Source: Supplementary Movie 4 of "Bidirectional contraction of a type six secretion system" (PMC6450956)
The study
The authors image the type six secretion system (T6SS), a phage tail-like apparatus that bacteria use to deliver proteins into neighbouring cells. An inner tube is enclosed by a contractile sheath, which is built from a baseplate at the cell envelope (the proximal end) and grows at its other, distal end. The main organism is enteroaggregative Escherichia coli; they use live fluorescence imaging and electron cryotomography to study how the sheath behaves.

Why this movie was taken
It shows a second species, Vibrio cholerae 2740-80, for comparison with E. coli. The sheath protein TssB1 (VipA) is fused to sfGFP, so the greyscale signal reports sheath protein, both assembled and free in the cytoplasm. Single panel: a typical field of many live cells. One frame every 3 s; the printed clock (min:s) runs from 00:00 to 15:30. Scale bar 2 µm. Blue arrowheads added by the authors mark selected events.

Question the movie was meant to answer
How do the labelled sheath structures in V. cholerae change over time, and, if they shorten, towards which end?

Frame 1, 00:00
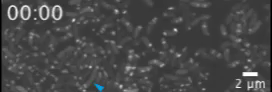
These Vibrio cholerae cells carry the T6SS, a membrane-anchored machine that fires a tube loaded with effector proteins into neighbouring cells. From earlier work, sheath subunits (VipA/VipB) polymerise around the inner tube from a baseplate on the envelope, adding at the distal end over tens of seconds until the sheath spans much of the cell. Contraction then roughly halves its length within milliseconds, driving the tube outward, and the ATPase ClpV dismantles the spent sheath so its subunits can be reused. At 3 s per frame, growth and disassembly can be followed, but contraction should appear as a jump between frames. In the standard model the sheath collapses toward the anchored baseplate; the movie tests whether that always holds, by asking which end stays put.

The population already looks engaged in sheath assembly. Many cells hold one or more concentrated VipA-sfGFP foci or short rods above a dimmer cytoplasmic pool, which probably supplies further assembly, while others show mainly diffuse signal. Crowded neighbours provide potential targets. The foci could be young, contracted or end-on sheaths, or aggregates, and one frame cannot separate these. The authors' arrowhead marks a cell to watch, but no contraction or its direction can be read yet.

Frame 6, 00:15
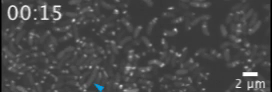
The labelled sheath structures are essentially at rest over these 15 s. Nearly all the VipA-sfGFP foci, including neighbouring pairs and clusters, keep their places and approximate brightness, and I can follow no rod that clearly lengthens, snaps shorter or dissolves. V. cholerae builds a whole sheath in 20–30 s [PMC4632598], so growth should have been visible in this time and most of the foci are probably not actively elongating. They could be extended sheaths held across these narrow cells before firing, contracted sheaths awaiting ClpV, which takes tens of seconds, or longer-lived aggregates. Fifteen seconds is too short to separate these.

The cell beside the arrowhead shows only faint, even signal at this point. It fills the cell's whole width, about 0.6 µm, so it is the cytoplasmic VipA pool rather than a sheath, which looks less than half as wide. The authors' event has not begun, so the direction of contraction remains open.

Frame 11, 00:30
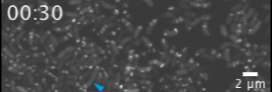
Most sheath structures are still neither growing nor being dismantled at a rate I can see. One short VipA-sfGFP rod lies across the width of its cell rather than along it, and it keeps its length and angle for the whole 15 s. It could be a sheath that has finished growing on reaching the opposite side of the cell, or a contracted one awaiting ClpV. Its steady length argues against active polymerisation, and its steady brightness against rapid disassembly.

The possible exception is a tight group of foci, where two neighbours merge into a short curved signal only in the last 3 s. A sheath that contracted or broke loose could do this, but so could small movements of adjacent sheaths that the microscope cannot separate. With one frame and no identifiable anchored end, I would not call it a contraction.

The arrowed cell still holds only its diffuse pool of subunits, so it offers no sheath whose shortening could be read.

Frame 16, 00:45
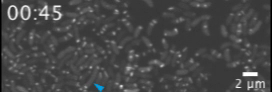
A few VipA-sfGFP structures are now changing or losing signal, while most of the population's sheaths stay as they were. In a cluster of cells in the crowded region, a bright, bent signal gives way by 00:36 to two foci, one of which has weakened by 00:45, and a short curved signal elsewhere in the crowd fades. Gradual loss fits ClpV taking spent sheaths apart and returning subunits to the cytoplasm better than contraction, which should finish between two frames. The abrupt break-up of the bent signal could include a contraction, but I cannot tell one bent sheath from two neighbours, and drift out of focus could also dim them.

By contrast, the rod lying across its cell's width and the paired foci in nearby cells barely change, so disassembly is not synchronous: each sheath appears to be at its own stage. The rod has now held its length for at least 30 s, which further argues against active growth.

The arrowed cell still shows only diffuse VipA, leaving the direction of contraction open.

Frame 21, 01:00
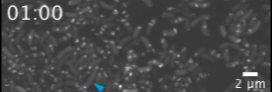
Sheath structures continue to behave independently, even within a single cell. One cell in the crowd begins this interval with two VipA-sfGFP foci along its length. The weaker one fades unevenly and is no longer distinct from about 00:54, while its brighter neighbour stays in place. The surviving focus does not clearly brighten, so the two probably did not merge. The loss would fit ClpV dismantling one spent sheath while the other is left intact, with subunits returning to the shared cytoplasmic pool. I saw no contraction beforehand, though, and a sheath tilting or moving out of focus could look the same.

A short rod just beside this cell keeps its length and angle, and so does a longer, slanted rod in a cell close to the arrowed one. Many foci elsewhere have also lasted a minute, longer than the tens of seconds a spent sheath usually takes to be dismantled. Extended sheaths that have not fired are a likely explanation for many of them: V. cholerae sheaths can stay extended for up to 220 s [PMC6745524]. Stable aggregates remain possible for others.

The arrowed cell still has no distinct sheath, so the direction of contraction is untested.

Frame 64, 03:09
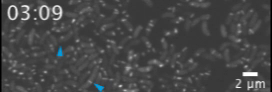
The originally arrowed cell builds a sheath, and a nearby cell fires one. In the arrowed cell a faint VipA-sfGFP focus appears against one side wall at 01:36–01:39 and lengthens across the cell to the opposite side by about 02:06. Some 30 s for roughly half a micrometre fits normal V. cholerae assembly. The wall where the focus began is probably the baseplate end, because subunits join distally, and growth probably stopped at the far envelope. The sheath then keeps its length to 03:09, loaded but unfired.

In a cell close by, a slanted rod that had held its length since the start shortens between 01:15 and 01:18, from about 0.66 to 0.42 µm, and brightens by more than half. One end stays fixed while the other jumps toward it, and the total signal barely changes, as expected for a contraction. The compact focus shrinks and fades by about 02:27, which fits ClpV recycling it over roughly a minute. I did not see this rod being built, so I cannot say which end carried the baseplate.

Elsewhere, the cell left with one central focus loses it by 02:09 and keeps an even cytoplasmic signal, as expected if ClpV returned the subunits to the pool. A short rod beside it persists throughout, so turnover remains independent between sheaths.

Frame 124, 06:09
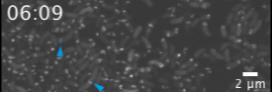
Two cells build new sheaths from their free VipA while others lose theirs. At the tip of the second arrowhead, a long cell that held only diffuse signal from about 03:50 starts a faint focus against one side wall at 04:42–04:45. It extends toward the opposite wall by about 05:09 and then stays extended, so the starting wall is probably the baseplate end. The cell that lost its two foci earlier also reassembles: one mid-cell focus appears at about 04:21 and a second from 05:00 to 05:12, while its cytoplasm dims. A neighbouring cell's diffuse signal hardly changes over the same period, so bleaching does not explain the dimming and the free subunits were probably recruited.

In a nearby cell, a focus flickers from 05:12 and vanishes between 05:24 and 05:27. That is abrupt for ClpV disassembly, so it may have left the focal plane. Close to the second arrowhead, a slightly elongated signal becomes compact between 05:39 and 05:45. It could be a contraction or a tilting sheath, and neither end can be identified as the baseplate.

The thin rod in the originally arrowed cell keeps its length throughout. It has now stayed extended for about four minutes, so finishing growth does not by itself trigger firing. Neither sheath with a known starting end has contracted yet, so direction is still open.

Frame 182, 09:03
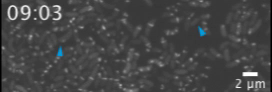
Both arrowed sheaths now contract, and each collapses toward the wall where its assembly began. In the first arrowed cell the sheath shortens between 06:57 and 07:00, after nearly five minutes extended. Its far end retreats by about 0.2 µm and the remaining focus lies where the sheath started. That focus is dimmer than the rod, so some of it may have left the focal plane, and it is gone by about 07:12. In the second cell the band across the cell shortens between 07:54 and 07:57, from about 0.55 to 0.34 µm, with little change in total signal. Only the far end moves. Since the sheath starts at its baseplate, both are contractions toward the baseplate, the canonical direction.

The second cell's compact focus lasts until about 08:24 and has faded at 08:27, about 30 s, as expected for ClpV disassembly. A brighter short focus then appears nearby by 08:36 and weakens by 09:03. It arises too quickly to follow, so I cannot tell a new sheath from one moving into focus.

The first arrowed cell has a new transverse rod beside the old site by about 07:36. Recycled subunits may have supplied it, since it follows within half a minute of the loss. Next to the third arrowhead, a curved cell also builds a transverse band from 07:09, so recycling and assembly continue together.

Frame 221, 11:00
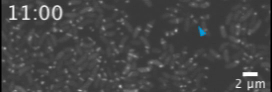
At the remaining arrowhead, the cell beyond its tip builds a sheath with a clear starting end. The cell holds only diffuse VipA-sfGFP until about 10:03. A faint focus appears at one wall at 10:09 and lengthens toward the other side by about 10:33, reaching about 0.6 µm in some 24 s, as expected for V. cholerae assembly. It then keeps its length to 11:00. The starting wall is probably the baseplate end, so this sheath can report direction if it fires.

Short-lived and long-lived structures still sit side by side elsewhere. In the crowded region, a small focus beside a brightly labelled cell is already visible at 09:03, lasts until 10:18 and is no longer distinct by 10:24. Loss within about 6 s could be ClpV finishing a contracted sheath, though it could also have left the focal plane. Just across that cell, a short tilted rod keeps its length and angle throughout, so it is probably an unfired sheath or a stable assembly.

In the bright central cluster, a focus lengthens away from its neighbour between 10:15 and 10:42, and the pair comes to look like one slanted rod that is still there at 11:00. It may be two sheaths lying end to end, because the light along it stays uneven.

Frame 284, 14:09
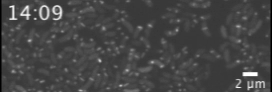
The third arrowed sheath contracts toward its starting wall. It stays extended until 11:36, about a minute after its growth ended, and by 11:39 is a compact focus about half as long and half again as bright. The total signal changes little, and the focus sits at the wall where assembly began, so this too is a contraction toward the baseplate. The focus holds for over half a minute, then shifts and dims from about 12:18, which would fit ClpV breaking it up.

The slanted rod in the central cluster breaks up at 12:39. One half draws back to a brighter focus at its outer end and is lost between 12:57 and 13:00, while the other half persists as a short rod. Two end-to-end sheaths, of which one contracted, would explain this, but I cannot place either baseplate.

Just beyond the pole of a brightly labelled cell, a focus is clear to 13:24, dim at 13:30 and barely detectable by 13:39, which fits ClpV dismantling a spent sheath. That pole's own focus brightens over the same 20 s and stays bright. It gains more signal than its neighbour loses, so subunits released there could not be its only source. The short tilted rod beside this cell and the new transverse rod in the first arrowed cell last throughout, so firing remains sheath by sheath.

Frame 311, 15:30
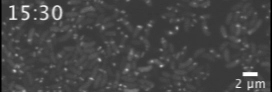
The polar focus in the brightly labelled cell loses part of its VipA-sfGFP and then steadies. Its peak falls by about a third from 14:09 to 14:33 and changes little afterward to 15:30. Most of the drop comes in under half a minute, too uneven for bleaching. ClpV could be removing part of the assembly, or the focus could have tilted or moved in depth. The rest of that cell brightens too little to show that subunits returned to the cytoplasm. Because much of the focus survives, it does not behave like a typical spent sheath.

A neighbouring pair of short parallel rods gives the best shortening candidate here. One becomes compact toward one end between 14:51 and 14:54, is nearly gone by 15:15, and a focus lies close by at 15:24. Contraction, disassembly over about 20 s and re-assembly would fit, though the change is near the resolution limit and the baseplate end is unknown.

The tilted rod still persists, so turnover remains sheath by sheath. Across the movie, the three arrowed sheaths, whose starting ends could be followed, all contracted toward that end. V. cholerae therefore shows baseplate-directed contraction here, and I saw none toward the distal end.

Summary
V. cholerae builds the T6SS sheath from a shared pool of VipA/VipB. From earlier work, a baseplate on the envelope starts the sheath, subunits add at the distal end, contraction drives out the inner tube, and ClpV recycles the spent sheath.

Many cells already held VipA-sfGFP foci or short rods at 00:00, and each structure then followed its own timetable. The three arrowed cells each run through assembly, a wait and contraction. The first starts a sheath at one wall at 01:36, spans the cell by 02:06 and contracts at 07:00. The second assembles from 04:42 to 05:09 and contracts at 07:57. The third assembles from 10:09 to 10:33 and contracts at 11:39. Assembly took about 25–30 s each time. The contracted foci disappeared over about 10 s to more than half a minute, as expected of ClpV-driven disassembly. Another cell gained two foci by 05:12 as its cytoplasm dimmed while a neighbour's did not, suggesting recruitment of free subunits. Many foci and some short rods lasted minutes beside these, and the population still held assembled sheath at 15:30.

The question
The movie answers it for the sheaths that can be followed from their start. In all three arrowed sheaths (06:57–07:00, 07:54–07:57 and 11:36–11:39) the far end jumps inward between two frames and the compact focus lies at the wall where assembly began. Because V. cholerae sheaths grow at the end distal to the baseplate [PMC5511345], that wall is the baseplate side, so these are canonical contractions. The authors' legend also calls the three arrowed events canonical. The second and third keep roughly the same total signal while becoming brighter and shorter, which argues against loss of focus; the first dims, so it is the weakest of the three by that test. Other shortenings, at 01:15–01:18, 12:39 and 14:51–14:54, have no visible starting end and say nothing about direction. I saw no contraction toward the distal end, but three sheaths cannot show that it never occurs, and these lengths, near 0.3 to 0.7 µm, are close to the resolution limit. The baseplate itself is unlabelled.

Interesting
First, the wait before firing varied greatly: nearly five minutes in the first arrowed sheath, almost three in the second and about one in the third. Reaching the far envelope therefore does not itself trigger firing. In other V. cholerae imaging, sheaths stayed extended for up to 220 s, and not without TagA [PMC6745524], so TagA may be holding these. I am confident of the waits and moderately confident of the cause. Imaging TagA with VipA, in wild type and a tagA deletion, would test it.

Second, V. cholerae probably also has its distal end held by TagA, yet these sheaths let go there. In E. coli, TagA-like anchoring is needed for contraction toward the distal end [PMC6745524]. The V. cholerae distal attachment may be weaker than its baseplate attachment. This is a guess; swapping TagA between the species and scoring direction would test it.

Third, around 00:54 one focus faded while another in the same cell remained. Elsewhere, ClpV is known to gather on a sheath only after it contracts [PMC4632598], so the survivor may have been extended, or an aggregate. I am fairly sure of the unequal loss but unsure of the cause. Two-colour ClpV and VipA imaging would help.

